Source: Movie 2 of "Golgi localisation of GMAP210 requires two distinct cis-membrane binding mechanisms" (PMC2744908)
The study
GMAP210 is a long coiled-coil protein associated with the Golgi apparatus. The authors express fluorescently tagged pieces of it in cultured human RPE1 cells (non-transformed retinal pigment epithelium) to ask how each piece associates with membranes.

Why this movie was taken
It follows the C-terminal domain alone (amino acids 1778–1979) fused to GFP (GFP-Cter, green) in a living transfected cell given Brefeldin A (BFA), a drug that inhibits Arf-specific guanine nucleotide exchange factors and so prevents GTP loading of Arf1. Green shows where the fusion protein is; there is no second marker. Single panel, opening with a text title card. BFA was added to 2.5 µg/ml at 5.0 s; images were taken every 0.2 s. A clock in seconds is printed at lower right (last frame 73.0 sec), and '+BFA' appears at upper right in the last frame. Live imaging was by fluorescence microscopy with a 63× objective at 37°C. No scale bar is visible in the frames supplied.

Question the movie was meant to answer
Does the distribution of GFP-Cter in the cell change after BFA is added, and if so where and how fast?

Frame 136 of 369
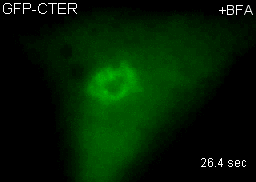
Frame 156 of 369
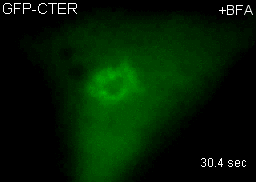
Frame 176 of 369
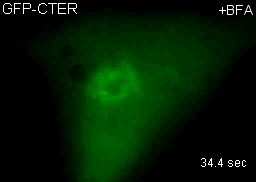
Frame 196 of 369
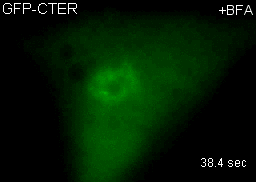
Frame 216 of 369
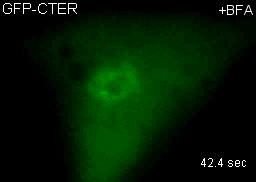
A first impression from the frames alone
A small site keeps its GFP-Cter while the ring around it empties. Seen: a small bump is already present on this inner edge in frames 11-12 but is unremarkable against the bright ring. From about frame 136-148 it stands out as a spot or short streak. It stays nearly fixed to frame 369 as the ring fades toward the cytoplasm, and the kymograph shows it as a continuous thin line after the ring signal has decayed. Inference: if it were only a thicker piece of the same exchanging pool, it should fade in proportion. Its contrast holds, which suggests a second mode of retention: longer-lived Arf1-GTP, an Arf1-independent anchor, centrosome-associated protein (GMAP210's C-terminus has been linked to the centrosome, and the Golgi often surrounds it), or a clump of expressed protein. It has no marker, so its identity is open.

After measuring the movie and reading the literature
Centrosome keeps golgin fragment after Golgi loses it
In the one filmed cell, brefeldin A strips most of a GMAP210 tail fragment off the Golgi within about a minute while one tiny spot at the Golgi's edge keeps it; the authors had already marked that spot as the centrosome and concluded that a different mechanism holds the protein there.

First, what could not be tested: this movie has no centrosome marker, it shows one cell, and none of the other three movies has brefeldin A. The spot's identity and the cause of its retention are therefore inferred.

The C-terminal domain of GMAP210 sits on the Golgi, probably by binding Arf1-GTP, so brefeldin A should release it. The first reader saw one small site on the Golgi ring that kept its label. That is correct for 1 site in 1 cell.

The site is a short streak on the inner lower-left edge of the ring, a small bump at first and the brightest object in the Golgi area once the ring empties. Relative to nearby cytoplasm, the ring keeps 23% of its excess, the ring around the site 37%, and the site 82%. Of 256 overlapping ring boxes that started equally bright, none reaches this; their mean is 0.23 and maximum 0.49. Neither site nor adjoining ring is saturated, and they share bleaching and drift, so an artefact is unlikely.

Some measurements qualify this. The site's raw brightness falls to 0.67, much like the cytoplasm. With another cytoplasm region the fractions become 1.02 for the site and 0.59 for the ring; with a pre-drug baseline, 1.01 and 0.25. The order is stable, the size is not. The site's contrast over its adjoining ring also rises (raw 18 to 32) instead of holding. That could be gain of released protein, but early overlap with the bright ring could produce it too.

The first reader left the identity open among four possibilities. One, the centrosome, is the published answer. Figure 4H shows this very movie with an arrow on this spot, and its legend says fluorescence at the centrosome decreased only slightly. The text draws the reader's conclusion, that Golgi and centrosome binding use distinct mechanisms. Support outside the movie is thin but consistent: ninein co-label in one fixed cell, one other drug-treated cell with a remaining paired spot, and nocodazole-sensitive label, reported without data. The authors hypothesise affinity for microtubule minus ends and note that full-length GMAP210 is not seen at the centrosome; PMC2602600 agrees for the endogenous protein. The behaviour may thus belong to the isolated fragment (inference). Long-lived Arf1-GTP or a condensate remain possible but less likely.

The observation is confirmed and the explanation is already in the source paper. Only the decay measurement, in one cell, is added. I score it low.

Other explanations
Thicker piece of the same exchanging Golgi pool, about 1%: 0 of 256 matched boxes retain as much.
Golgi membrane with longer-lived Arf1-GTP, about 3%: for, the site abuts the ring; against, one compact site agreeing with the ninein-positive spot in a fixed cell. Not excluded by this movie.
Clump or condensate of expressed protein, about 3%: for, overexpressed golgins including GMAP210 can form condensates (PMC7589415, abstract only); against, authors report a nocodazole-sensitive label and no aggresomes at the centrosome in RPE1 cells, both unshown.
Bleaching, drift, saturation or compression, about 1%: the adjoining ring shares them and empties; no saturated pixels in either.

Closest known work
Nearest is the source itself, PMC2744908 (opened): same movie, same spot, same inference; it lacks decay numbers.
PMC2602600 (passages opened): endogenous GMAP210 not detected at the centrosome; no BFA test of the fragment in the passages read.
PMC4406126 (passages opened): GRAB anchoring, redistribution to ERGIC in BFA, proposed Golgi-centrosome link; no retained C-terminal spot in the passages read.
PMC7589415 (not opened, abstract only): golgin condensates; a rival.
Left as new: only the decay measurement in one cell.

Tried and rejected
Gaussian plus plane fits before about frame 220 caught the ring edge (widths at bounds), unused. Rising local contrast was not taken as proof of gain, because the early ring overlaps the spot. My first report said saturation could only understate ring loss; I then counted it and found none in the spot or adjoining ring. I also said the spot loses a fifth and then plateaus; that holds for one normaliser and baseline only. S1, S3 and S4 cannot serve as repeats or controls.

